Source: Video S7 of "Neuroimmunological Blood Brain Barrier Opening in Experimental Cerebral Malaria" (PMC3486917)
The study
The authors infect mice with different rodent malaria parasites and use intravital confocal microscopy, through a cover-slipped cranial window over the parietal cortex, to watch infected red blood cells, blood flow and vessel integrity in the living, anaesthetised animal.

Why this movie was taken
It shows cortical microvessels of a mouse infected with Plasmodium yoelii 17XL expressing red fluorescent protein (PyXL-RFP), imaged at high parasitemia (>50%). The mouse is probably Swiss Webster, but the caption does not say. Red: infected red blood cells. Green: BSA-FITC, a plasma marker injected before surgery to show the vessel lumen. Blue: nuclei (Hoechst), according to the matching figure. Uninfected blood cells exclude the marker and appear as dark ovals or streaks, their shape depending on speed. The field contains a larger vessel with two capillaries running parallel to it. Single panel, 25 frames, about 1.6 s apart, clock 0.00 to 39.12 s. No scale bar in the frames.

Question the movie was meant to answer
What is the state of blood flow in the larger vessel and in the capillaries, and where are the infected cells and how do they behave?

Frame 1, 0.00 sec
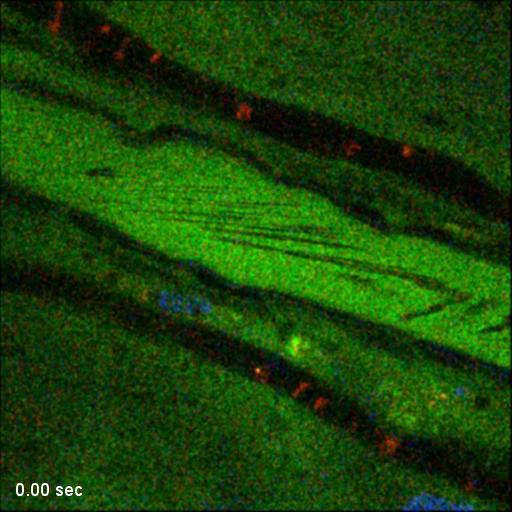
These are blood vessels in the cortex of a living mouse: a larger vessel flanked by two parallel capillaries. Normally, pressure-driven flow carries plasma and red cells through both, and capillaries deliver oxygen as cells squeeze through in single file. Endothelium with tight junctions keeps albumin inside the lumen. *P. yoelii* 17XL grows inside red cells, and infected cells that stick to endothelium could block flow, so the experiment asks where they lodge and which vessels remain perfused.

The larger vessel is open and its blood is moving: BSA-FITC plasma fills its lumen, and uninfected cells are drawn into long, thin shadows because they move during the scan. The movement is already unsteady. Toward one end of the vessel a long shadow thickens and bends back into a V, and others near it tilt the opposite way, so these cells braked and briefly reversed. The shadows are sparse, which fits the severe anaemia expected at this parasitemia, although one optical section cannot measure hematocrit. No clear RFP-positive cell appears in this lumen.

The capillaries look very different. Their lumens contain almost no plasma marker, yet scattered infected cells lie along them, mostly compact rather than smeared. Probably plasma flow there had stopped or nearly stopped before the marker was injected; lumens packed with uninfected cells could also exclude it. Marker signal in the surrounding tissue is higher than in these capillaries, suggesting possible leakage, but out-of-focus fluorescence could contribute. Later frames must show whether the infected cells are truly fixed.

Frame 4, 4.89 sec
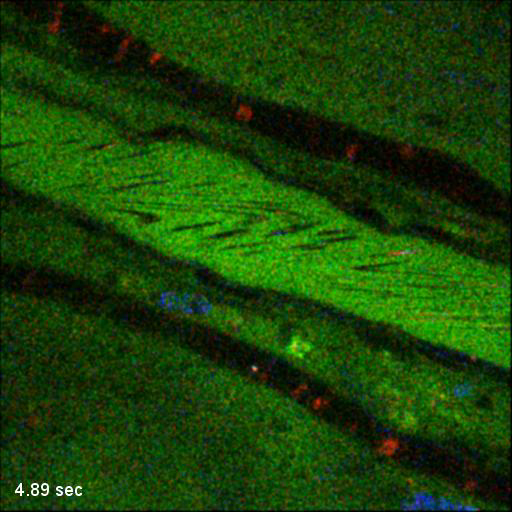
The infected cells in the capillaries stay put while blood keeps moving a short distance away. Over nearly five seconds, the RFP-positive cells hold their order and spacing in both capillaries, with only small changes in shape and brightness, and no BSA-FITC plasma enters. This supports stalled flow there. Stasis alone does not show adhesion, because any cell stays put where nothing pushes it; packing or binding to endothelium could each contribute.

The larger vessel's blood swings between two directions. At 1.63 s its cells leave only long forward streaks; at 3.26 s most shadows tilt the other way, with a few hooks between them; now both tilts appear in one scan. In a line-by-line scan, a flipped tilt means the cells moved backward, so flow oscillates rather than running smoothly forward.

This lumen now also shows brief RFP streaks, so infected cells do travel in it, smeared by motion, whereas none was clear at the start. One streak overlaps with Hoechst, probably parasite DNA. Free movement here means infection by itself does not arrest a red cell; the vessel, its flow or the parasite's stage could make the difference.

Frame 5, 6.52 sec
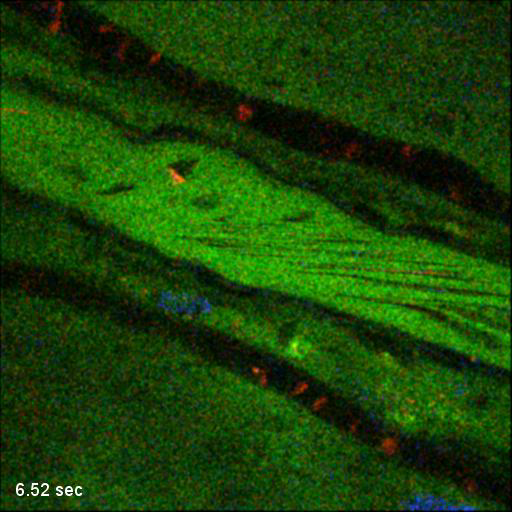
Blood in the larger vessel is surging rather than flowing evenly. One RFP-positive cell and several uninfected cells appear compact, so they were almost still when scanned. Further along, other cells are drawn into long, thin shadows, one of them curved, and a faint RFP streak runs among them. If lines are scanned from top to bottom, flow slowed for a fraction of a second and then sped up. The opposing tilts of shadows across these two frames fit brief reversal, though position along the vessel could contribute. Heartbeat or breathing probably drives the surges, perhaps against raised downstream resistance.

In the capillaries, infected cells keep their places and no BSA-FITC enters, so whatever pulsation reaches them does not visibly shift them. That fits blockage or adhesion, but cannot separate the two. The moving infected cells may also carry parasites at a different stage from the stationary ones.

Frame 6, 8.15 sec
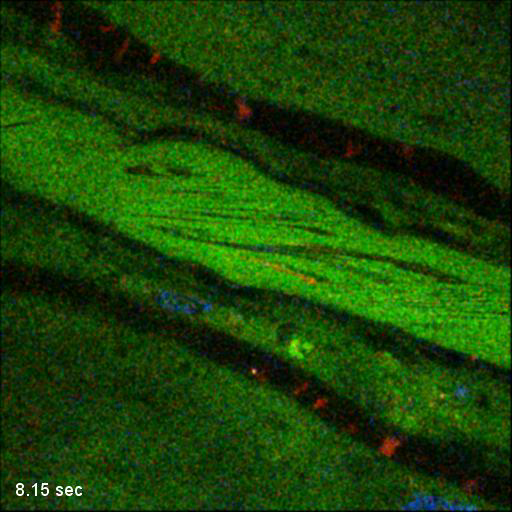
The larger vessel still carries blood in pulses, and infected and uninfected cells ride them alike. One RFP-positive cell leaves a thin streak that ends in a compact head, and a nearby uninfected shadow thickens the same way at a similar level. If lines are scanned from top to bottom, both cells slowed together, so this infected cell was probably carried passively. Compact and drawn-out cells alternate along the scan. If scanning fills most of the 1.6 s, each swing lasts a few tenths of a second or less, which suits heartbeat better than slow breathing. Most shadows tilt one way, pointing to net forward flow, with perhaps brief backflow.

A small RFP spot at this vessel's edge stays put across both frames. It could be an infected cell or debris held at the wall, or material just outside it.

The capillary infected cells again hold position without plasma entry, through several of these probable pulses.

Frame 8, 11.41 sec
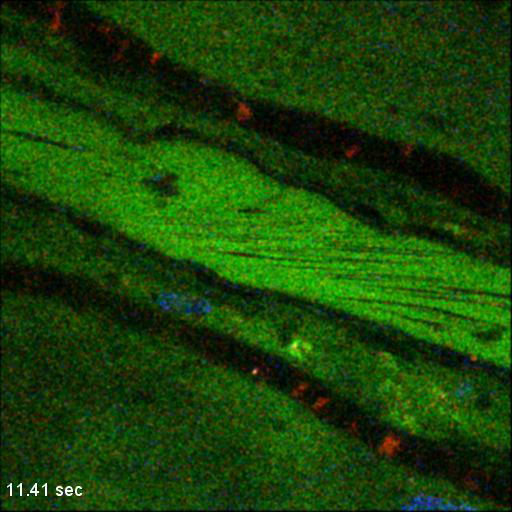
Blood in the larger vessel reverses direction, strengthening the case for oscillating flow. About 1.6 s before this frame, most cell shadows tilted opposite to those at 8.15 s; now the tilt is back. In a line scan, such a flip means cells moved the other way. RFP-positive cells shared the backward tilt, so infected and uninfected cells were probably swept back together.

Now a compact clump of uninfected cells, then long thin shadows, then compact cells again suggest slow, fast, slow flow. If scanning fills most of the 1.6 s, the slow phases lie roughly half a second apart, so breathing is also a plausible driver. The flatter forward shadows mean faster cells than the steeper backward ones, and forward tilts have filled more of the scans so far, so blood probably advances on balance. How much it delivers is unknown: an open, plasma-filled lumen need not carry much blood.

Infected capillary cells hold position with no BSA-FITC entry, so these reversals do not visibly dislodge them. That still cannot distinguish adhesion from blockage.

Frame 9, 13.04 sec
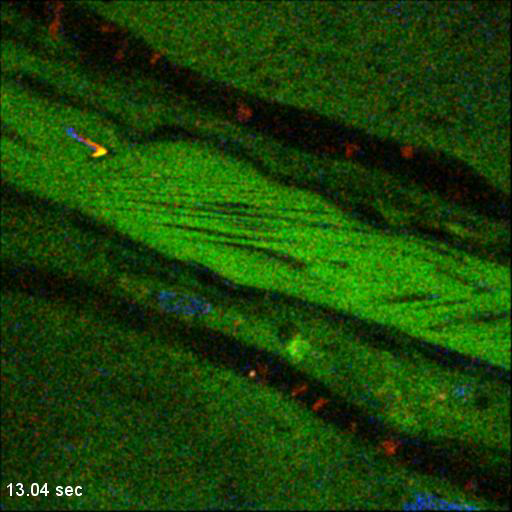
Blood in the larger vessel reverses direction within a single scan, direct support for oscillation. An RFP-positive cell carrying a Hoechst signal leaves a hooked streak: it travels one way, stops and turns back. Below it, uninfected cells are drawn out in the first direction, then steepen and shorten as they slow, and cells further along tilt the opposite way. Position along the vessel cannot easily explain the hook, since one cell made it.

If scanning fills most of the 1.6 s, the two turns are about 0.4 s apart. Under isoflurane, mice breathe about every 0.6 to 0.8 s and their hearts beat about every 0.13 s (PMC4858227), while ketamine and xylazine nearly halve that heart rate (PMC10697927). The interval fits neither cleanly; a slowed heartbeat, breathing, or both could drive it. High downstream resistance, or pressure on the vessel, could add to the sloshing; the frames do not show which.

Capillary infected cells keep their places, changing only in brightness, and no BSA-FITC enters. Reversing pressure next door neither flushes nor refills these capillaries.

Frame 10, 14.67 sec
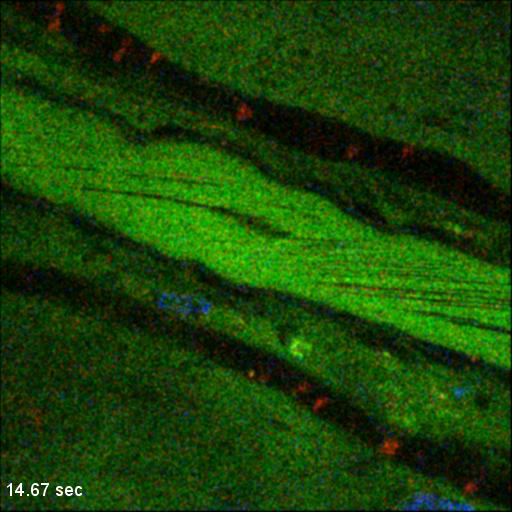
Blood in the larger vessel surges, slows and surges again, this time with no clear reversal. One uninfected cell leaves a long shadow, thin at first and thicker toward its end, so it was moving fast and then slowed. Further along, thin shadows tilted the same way show flow speeding up again, and a faint RFP streak among them suggests an infected cell carried with the rest. In the previous frame, cells in that same stretch tilted backward, so the direction depends on timing, not position. If scanning fills most of the 1.6 s, the two fast phases are roughly 0.3 to 0.4 s apart, close to the rhythm estimated earlier. Any backward phase may be brief, or may have passed where no cell was scanned.

Infected cells in the capillaries keep their order and places, and no BSA-FITC enters, so these vessels still look unperfused. One pinpoint particle at the lower capillary's margin is different: since the start it has crept a few tenths of an infected cell's width along the vessel. It shines in all three channels, so it may be reflective malaria pigment or debris rather than a cell carried by flow.

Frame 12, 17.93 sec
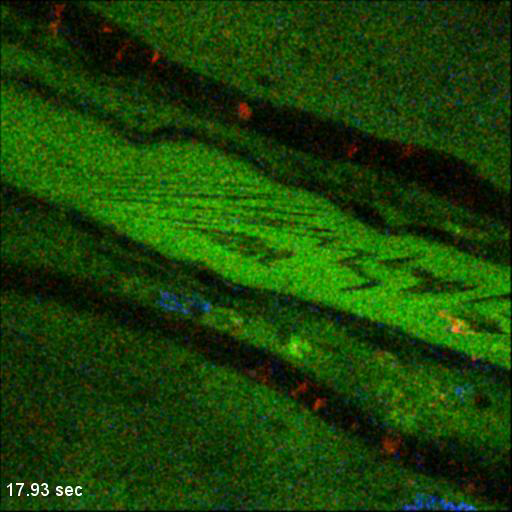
Blood in the larger vessel now jolts back and forth over distances of a few cell lengths. Uninfected cells first race forward as thin shadows, then slow to compact shapes, then leave zigzags. Neighbouring cells turn at about the same scan level, and an RFP-positive cell further along bends too, so the whole column probably sloshes together. The wall stays smooth across those lines, which argues against tissue shaking.

If scanning fills most of the 1.6 s, successive backward strokes of one cell are about 0.09 s apart. That is faster than the roughly 0.13 s between heartbeats of mice under isoflurane (PMC4858227), so single heartbeats are an unlikely cause. A pressure wave echoing off blocked branches, or a tremor of the animal, could add such jitter to the slower swing; both are guesses.

About 1.6 s earlier, a Hoechst-positive cell without clear RFP left a hooked shadow. It could be a leukocyte, or an infected cell with weak RFP.

Capillary infected cells hold their places and no BSA-FITC enters. Some brighten or dim, but none visibly advances.

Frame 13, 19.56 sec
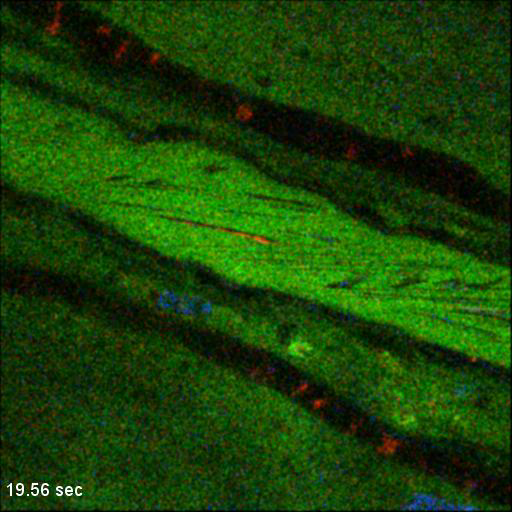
Blood in the larger vessel keeps swinging between fast, slow and backward movement. One RFP-positive cell leaves a long forward streak, thin at first and thicker at its end, so it raced and then slowed. Further along, thin shadows show fast flow again, short shadows tilt backward, and more thin forward ones follow. Short backward-tilted shadows also appear earlier in the scan. If scanning fills most of the 1.6 s, the two backward phases are about 0.3 s apart, near the slower rhythm estimated before; the rapid zigzags do not clearly recur.

One backward-swept shadow holds a small Hoechst spot without obvious RFP. A leukocyte nucleus would probably fill more of the cell, so parasite DNA with weak RFP is plausible. My earlier notes were therefore too quick to call every RFP-negative shadow uninfected.

Capillary infected cells keep their order and places, with slight shape changes that could be noise, and BSA-FITC still does not enter.

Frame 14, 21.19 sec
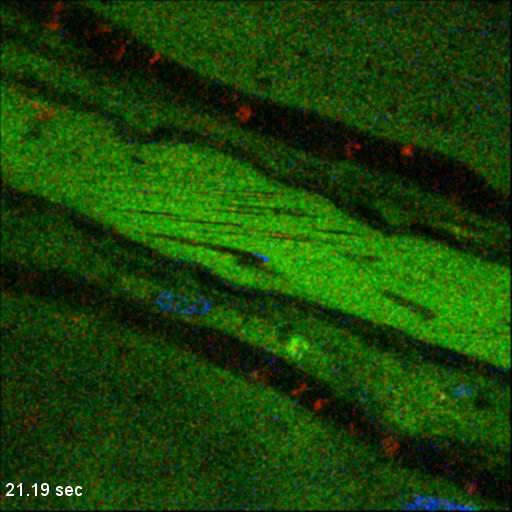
Blood in the larger vessel goes through another slow, fast, slow cycle, this time mostly forward. Near the upper wall, one RFP-positive cell and nearby uninfected-looking cells are compact, so they moved slowly together. Next come long, thin shadows and a faint RFP streak, then shorter, thicker shadows with the same tilt. If scanning fills most of the 1.6 s, the slow phases lie roughly 0.4 s apart, again near the slower rhythm. No clear backward stroke was caught.

One long shadow thickens as its cell brakes and ends in a bright Hoechst spot without clear RFP. A dark patch just behind could be the cell turning back, or a second cell. The small, off-centre DNA fits a parasite with weak RFP, though a leukocyte remains possible.

After 21 s, the capillary infected cells still keep their places and BSA-FITC stays out. One near the end of the lower capillary looks brighter, without visible displacement. Several dozen pressure swings, by this estimate, have not restarted flow there.

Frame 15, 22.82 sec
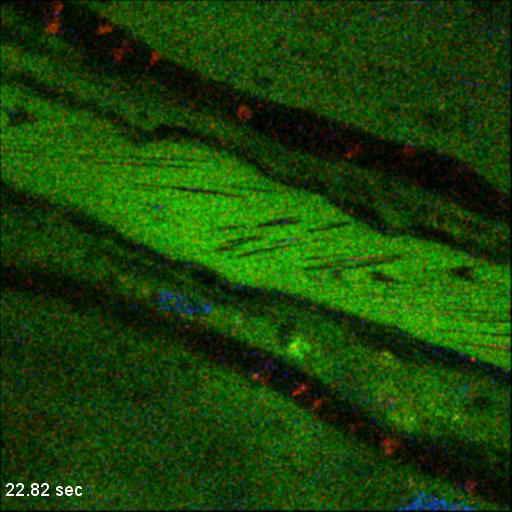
Blood in the larger vessel passes through nearly a whole oscillation in one scan. One cell is compact and slow, the next are long forward streaks, then several neighbouring cells tilt backward together, compact cells mark a stop, and fast forward streaks return with a faint RFP streak among them. If scanning fills most of the 1.6 s, the backward stroke lasts between 0.1 and 0.2 s and the forward surges are roughly 0.5 s apart, slightly longer than earlier estimates. The mostly forward flow of the last frame was therefore only a passing phase, and net delivery stays uncertain.

Several of these shadows carry faint Hoechst with little or no RFP. Above 50% parasitemia, many are probably infected cells, so RFP alone may undercount them; DNA remnants in young red cells are another possibility.

Infected capillary cells keep their places, some brightening and others dimming, while BSA-FITC stays out. Even a full forward-and-back cycle nearby leaves them visibly unmoved.

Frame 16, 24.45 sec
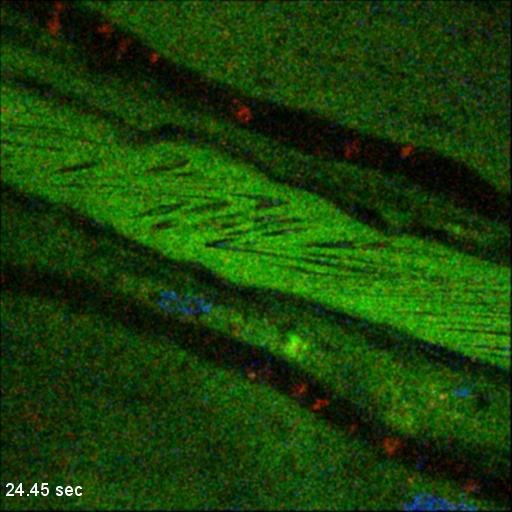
Blood in the larger vessel now reverses twice in quick succession, then surges forward. Thin forward shadows give way to short backward ones. Forward motion resumes, and a Hoechst-bearing cell slows and hooks back while its neighbours sweep backward together. A second, sharply V-shaped shadow, also with Hoechst, marks the turn back to forward, and fast streaks follow.

If scanning fills most of the 1.6 s, the main backward stroke lasts about 0.13 s and the two reversals are only about 0.2 s apart, so the 0.3 to 0.5 s spacing I treated as one slower rhythm is not regular. A slowed heartbeat could explain this shorter interval, perhaps combined with breathing. If the V is one cell, its forward arm outruns its backward arm, suggesting some net advance, at least briefly. More cells cross this section than in the previous frame, so cell supply is uneven.

In the capillaries, infected cells flicker in brightness but keep their places, and BSA-FITC stays out.

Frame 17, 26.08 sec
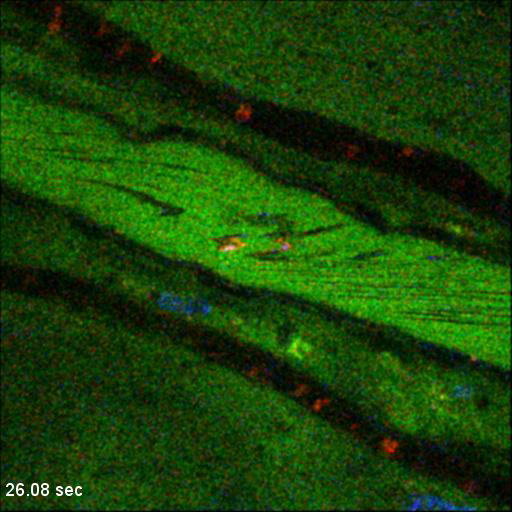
The infected cells in the larger vessel are caught at a turning point, where flow nearly stops and reverses. A faintly Hoechst-positive cell races forward, slows and hooks back. Just afterwards, two cells with strong RFP and Hoechst appear compact, with short bends, among backward-tilted shadows, before thin forward shadows return. If scanning fills most of the 1.6 s, this backward phase lasts about 0.15 s. The bends suggest the rapid jitter seen at 17.93 s has recurred, although overlapping cells could mimic it.

Slow movement makes infected cells easier to detect, but the hooked cell also slowed without clear RFP. Parasite stage, reporter level or depth may therefore matter.

Infected cells in the capillaries again stay put, without BSA-FITC entry. Most show little Hoechst beside their RFP, but one lower-capillary group has flickered weakly with it since early frames, so some of the dye does reach or remain in these stalled segments. Parasite stage, optical depth or uneven dye delivery could explain the rest.

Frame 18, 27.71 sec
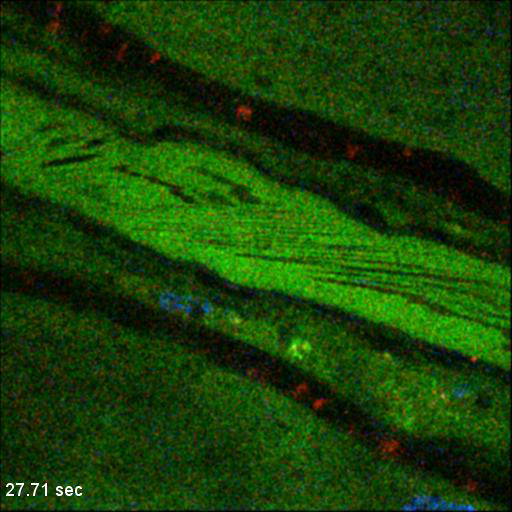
Blood in the larger vessel moves briefly backward, then forward for longer, so this scan favours net advance. Short backward-tilted shadows give way to a forward shadow that thickens as its cell slows, then to long thin streaks whose slant gradually steepens as flow decelerates. If scanning fills most of the 1.6 s, the visible backward stroke lasts about 0.1 s and the forward phase about 0.5 s. Small steps along the slowing shadow suggest rapid jitter on the longer swing. Faint RFP traces run among the fast streaks, but no compact infected cell is caught here.

Infected capillary cells keep their places, and BSA-FITC stays out. A small RFP spot at the larger vessel's edge also stays through the reversal, so it is probably held there or lies outside the lumen.

Between this vessel and one capillary, a bright FITC-channel cluster persists, and it is bright in the RFP channel too. Granular cells of this kind also lie outside well-perfused vessels in other recordings of this parasite, so an autofluorescent perivascular cell, perhaps a macrophage, is likelier than leaked albumin alone.

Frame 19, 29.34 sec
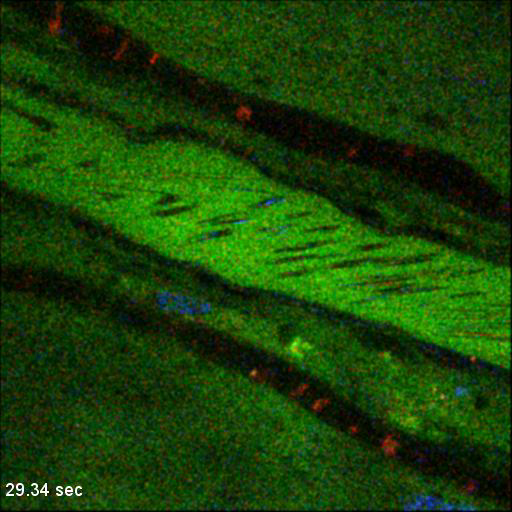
Blood in the larger vessel makes its most sustained backward stroke so far. After forward streaks, more than a dozen neighbouring cells tilt backward together before faint forward RFP traces return. If scanning fills most of the 1.6 s, this reversal lasts about 0.3 s, longer than most earlier backward strokes, though one at 3.26 s came close, and a shorter backward phase came before it. This scan therefore moves blood backward overall. Forward-moving cells travel partly with the scan, which draws out their shadows, so streak length cannot show which direction wins; tilt can. By tilt, forward strokes up to now have been faster and more frequent than backward ones, so blood has still advanced on balance.

Several backward-moving cells carry distinct Hoechst with little RFP, while a few show faint RFP. Weakly fluorescent infected cells remain plausible, so infected and uninfected cells probably slosh together.

Capillary infected cells stay put without BSA-FITC entry. Several look sharper, including spots in the lower capillary that were faint before; with no visible displacement, slight focus drift explains this better than new arrivals. Even this longer reversal does not visibly move them.

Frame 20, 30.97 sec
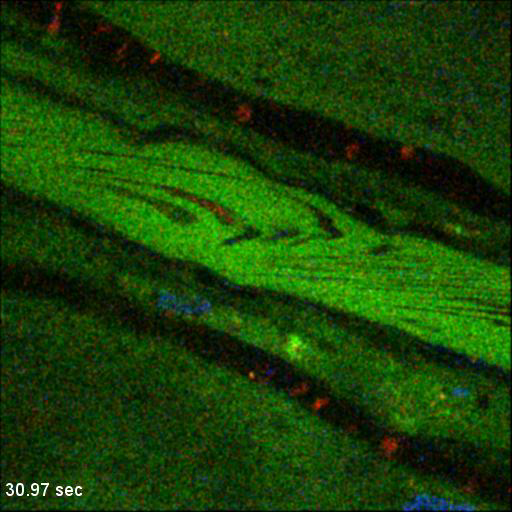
The infected cell in the larger vessel brakes exactly as its neighbours do, the clearest sign so far that plasma carries it passively. After thin forward streaks, one strongly RFP-positive cell leaves a curved trail that thickens as it slows, and RFP-poor cells beside it and near the upper wall follow matching curves. The cell near the wall hooks back, and two neighbours with faint Hoechst tilt backward at almost the same moment, so the column turns nearly together.

If scanning fills most of the 1.6 s, braking takes about 0.2 s but the backward stroke less than 0.1 s, before fast forward streaks return. The reversal of about 0.3 s in the last frame was therefore not a lasting shift; uneven backstrokes fit combined cardiac and respiratory pressure, though that is a guess.

Capillary infected cells keep their places; two in the upper capillary look brighter, and BSA-FITC stays out. The RFP spot at the larger vessel's edge is dim now but remains in the same place, so noise or focus explains the change better than release.

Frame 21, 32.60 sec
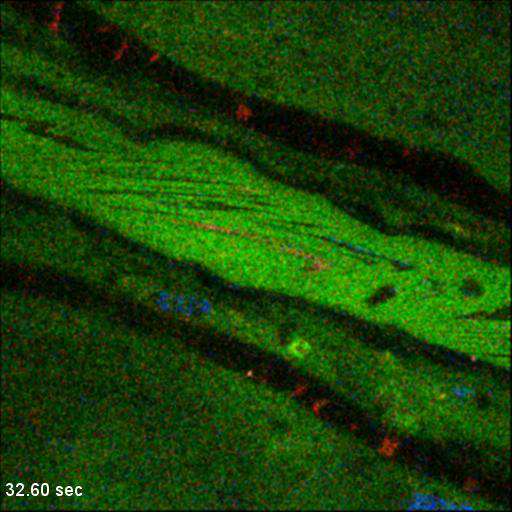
Blood in the larger vessel surges forward, brakes and briefly turns back, and two differently labelled cells brake together. One leaves a long RFP streak ending in a compact head; the other carries Hoechst without clear RFP, and its shadow thickens at almost the same scan level. Below them, cells are compact or tilted backward before thin forward streaks return. If scanning fills most of the 1.6 s, the slow phases are about 0.45 s apart and the backward stroke lasts about 0.1 s or less, within the range seen before. Whatever the second cell is, plasma probably carries both passively.

Capillary infected cells keep their places without BSA-FITC entry. Two in the upper capillary that shone at 30.97 s have dimmed, so brightness changes there reflect noise or focus.

The small RFP spot at the larger vessel's lower edge is clear again at its usual place, through another reversal. The FITC-channel cluster now looks ring-like, which suits a cell with a marker-free interior, though no Hoechst nucleus confirms a macrophage.

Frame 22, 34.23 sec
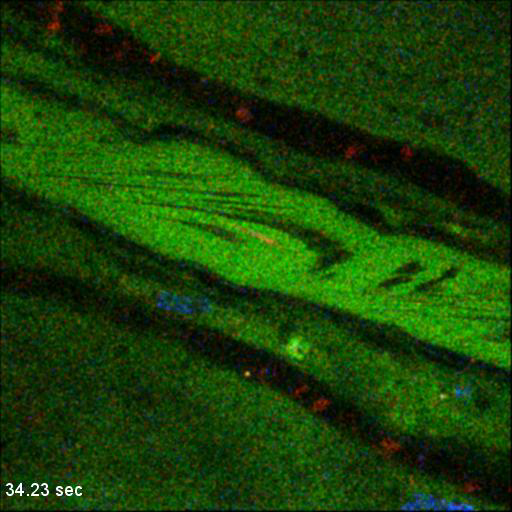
Blood in the larger vessel slows, turns back and surges forward again, with neighbouring cells reversing almost together. After thin forward shadows, one broad shadow hooks back and three nearby cells tilt backward before fast forward streaks return with faint RFP. The hook's width suggests a slow turn, though overlapping cells could widen it. An RFP-positive cell drifts forward beside RFP-poor neighbours until just before the turn, again consistent with passive carriage.

If scanning fills most of the 1.6 s, the backward stroke lasts about 0.1 s. It comes at nearly the same scan level as in the last frame, so the interval between frames may hold a near-whole number of cycles. A rhythm of about 0.4 s would fit, but two frames cannot prove it.

Infected capillary cells keep their places, and BSA-FITC stays out. Two in the upper capillary look brighter and rounder without advancing, so noise or focus is again likelier than arrival.

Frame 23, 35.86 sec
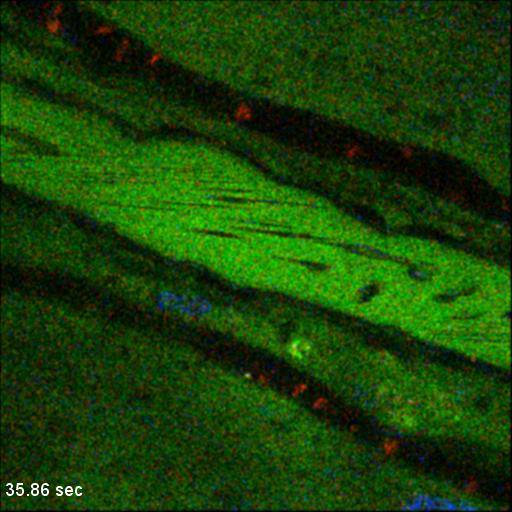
Blood in the larger vessel goes through slow, fast, braking, backward and fast phases, and again turns at almost the same point in the scan. After thin forward shadows, two cells thicken as they brake, the next two lie compact or tilted backward, and fast forward streaks return. If scanning fills most of the 1.6 s, the slow phases are about 0.45 s apart and the backward stroke lasts about 0.1 s. For a third frame the turn falls at a similar level. That would fit a fairly steady rhythm, but any period that divides the 1.6 s interval would look the same, so three frames cannot fix it.

Hoechst is smeared along one braking shadow and concentrated at its compact end, without clear RFP. Since the cell nearly stops there, motion blur alone cannot explain the missing RFP; weak reporter expression or another DNA-bearing cell remains possible.

Infected capillary cells keep their places, and BSA-FITC stays out. One of the two upper-capillary cells that had brightened has dimmed, again pointing to noise or focus. The pinpoint three-channel particle at the lower capillary's margin has crept further the same way, about half an infected cell's width in total, while its infected neighbours have not moved.

